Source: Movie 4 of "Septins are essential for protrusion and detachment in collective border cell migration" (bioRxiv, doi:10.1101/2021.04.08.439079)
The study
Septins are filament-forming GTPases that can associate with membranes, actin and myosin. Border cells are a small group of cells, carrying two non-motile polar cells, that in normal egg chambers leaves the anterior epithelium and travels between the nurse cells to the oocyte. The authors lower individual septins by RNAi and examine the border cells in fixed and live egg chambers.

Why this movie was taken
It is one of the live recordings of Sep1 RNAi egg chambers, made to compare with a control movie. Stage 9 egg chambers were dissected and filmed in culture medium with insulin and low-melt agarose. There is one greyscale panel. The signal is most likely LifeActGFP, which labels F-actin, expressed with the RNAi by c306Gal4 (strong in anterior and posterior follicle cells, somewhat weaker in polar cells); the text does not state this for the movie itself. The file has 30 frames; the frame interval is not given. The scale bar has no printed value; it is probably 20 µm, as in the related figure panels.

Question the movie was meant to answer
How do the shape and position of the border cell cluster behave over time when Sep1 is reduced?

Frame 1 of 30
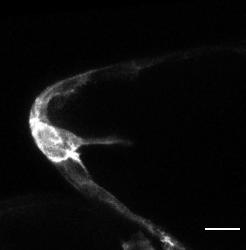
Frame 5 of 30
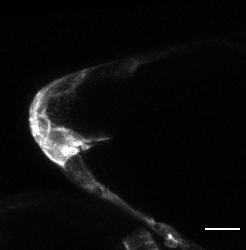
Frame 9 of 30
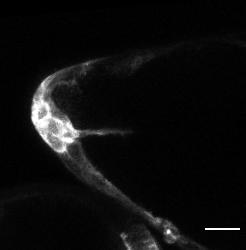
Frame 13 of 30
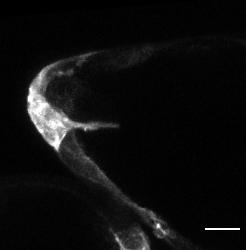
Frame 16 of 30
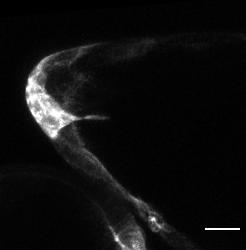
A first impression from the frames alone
The only clear forward surge of the bodies comes with a broad ragged front, not with a thin process. Seen: between frames 2 and 3 the first thin process collapses and the front becomes broad and ragged (frames 3-4). The bodies then bulge about 0.3 scale bar forward, exposing a round, outlined cell behind them at the tip (frames 3-6). By frames 7-8 a thin process has returned and the bodies have fallen back. The much longer processes of frames 9-14 and 24-30 bring no such surge. Inference: this is a comparison within one group. Cells with Sep1 lowered may still move when the front is broad, so the limiting step could be keeping a wide front rather than making force or releasing. The notes describe the surge but do not use it this way. It is one event, and a focal shift could contribute.

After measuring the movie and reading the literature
One brief lunge with a ragged broad front
In one fruit fly egg chamber with the septin Sep1 reduced, a stuck group of migratory cells made one small shift as its front briefly turned broad and ragged, but one such event cannot show that a broad front moves the cells, and in a second stuck group the cells shifted with a smooth round front.

The decisive tests cannot be run: there are no z-stacks, no frame interval and only one event. What follows concerns 1 broad-front event in 1 Sep1 RNAi group, compared with 1 other attached group.

Border cells must leave the front of the egg chamber and squeeze between nurse cells. This group never leaves; it mostly extends one long thin process. The first reader saw the bodies surge when that process gave way to a broad ragged front, and inferred that keeping a wide front is the limiting step.

The change of shape is clear. Front height in a fixed column is 5, 4, 17, 16, 11, 3 and 0 px in frames 1-7. The body jump is less secure. Against the tip wall it is 4.5 px at frame 2->3, the largest of 29 steps, and its oocyte-ward part is gone by frame 7. Against other structures it is 4.0, 2.3 and 3.5 px, and the oocyte-ward part ranges from 0.4 to 3.5 px. It is far below the claimed 0.3 bar and runs obliquely along the wall. Process collapse, broadening and jump share one interval. Tip-wall sharpness and lower-wall brightness also change by 13-14% at that step, so a local tilt or focus change contributes or may dominate. The 'exposed' round cell is outlined best in frame 9, beside a long thin process.

Movie 3 speaks against a broad ragged front being necessary. Its cells shift round an outlined pair at the tip with a smooth front: 7.6 px, 0.22 bar, over frames 18->22. This is one counterexample and not a clean one: tracking correlation is 0.79-0.86, the group dims by about 15% while the walls stay sharp, and the tracked return is in y more than x. Movies 1 and 2 lack landmarks.

I therefore favour back-and-forth shifting or rolling of an anchored group that coincided with one protrusion turnover. That is an inference; no cause was tested.

The source paper already reports mobile but non-advancing Sep1 RNAi cells, and broad control against thin knockdown protrusions. Fig. 4O includes the ragged front in yellow without comment; Fig. 2 and Supplementary Fig. 4 do not measure front width. Nearest in print is PMC9519887, where thin extensions are suggested to lack traction, bodies move toward a large protrusion, and attached cells shuffle. PMC5382290 correlates protrusion mass with cluster speed.

What remains is small: the 'abnormally thin' protrusion in this chamber was not fixed, and once became broad.

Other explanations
1. Local roll, tilt or focus change as main cause. For: jump size depends on reference, tip-wall sharpness and lower-wall brightness change at that step, body correlation drops to 0.88, cell interiors appear. Against: upper and lower wall sharpness steady; the ragged front is a real change of shape. About 32%.
2. A broad front gives traction and pulls the bodies, and keeping it is the limiting step (first reader). For: coincidence at 2->3 and loss of both by 6-7; front width correlates with mask centroid, rho 0.56, 0.40 without frames 3-5. Against: the mask includes the front, frames are autocorrelated, n = 1, order unresolved, oblique direction, Movie 3 shift. About 10%.
3. Movement of the wall patch, not the bodies. For: with the distant lower structure as reference the oocyte-ward part is 0.4 px. Against: 1.8-3.4 px downward remains under all four references. About 3%.

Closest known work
Nearest: PMC9519887 (opened). Same: in wild type, extensions elongate and contract, 'eventually forming a large protrusion, and the body of the cluster moves toward the protrusion'; very thin, non-retracting E-cad-induced extensions are suggested to lack traction, thicker Slbo-induced ones retract; attached slbo-mutant cells move back and forth. Differs: slbo and JAK/STAT, not septins; no thin-to-broad switch within one group.
PMC5382290 (opened). Same: protrusion mass against cluster speed, correlated in running and almost not in rotating mode. Differs: normal migrating clusters in 3D.
PMC6718686 (abstract only): Misshapen restricts protrusions and regulates contractility; different gene.
PMC9556596 (abstract only): Rac1 pools at protrusions and cables; different question.
Left as new: only that one Sep1-reduced leader, once, changed from a thin process to a broad ragged front and back.

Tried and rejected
Contour registration with rotation: spurious rotation up to -0.15 rad, replaced by translation plus wall-patch correlation. Mask centroid as movement: contaminated by the protrusion base (frames 20-25). Width-position correlations: not independent. First Movie 3 mask: dominated by the epithelial arc, missed the visible shift; replaced. Movie 3 tracking before frame 17: the patch changes target, not used. Whole-field focus jump: not supported, but a local change at frame 2->3 is present. Control comparison: Movie 1 cluster has no epithelial landmark. My earlier draft's claim that remote sharpness was unchanged was too strong and is corrected.

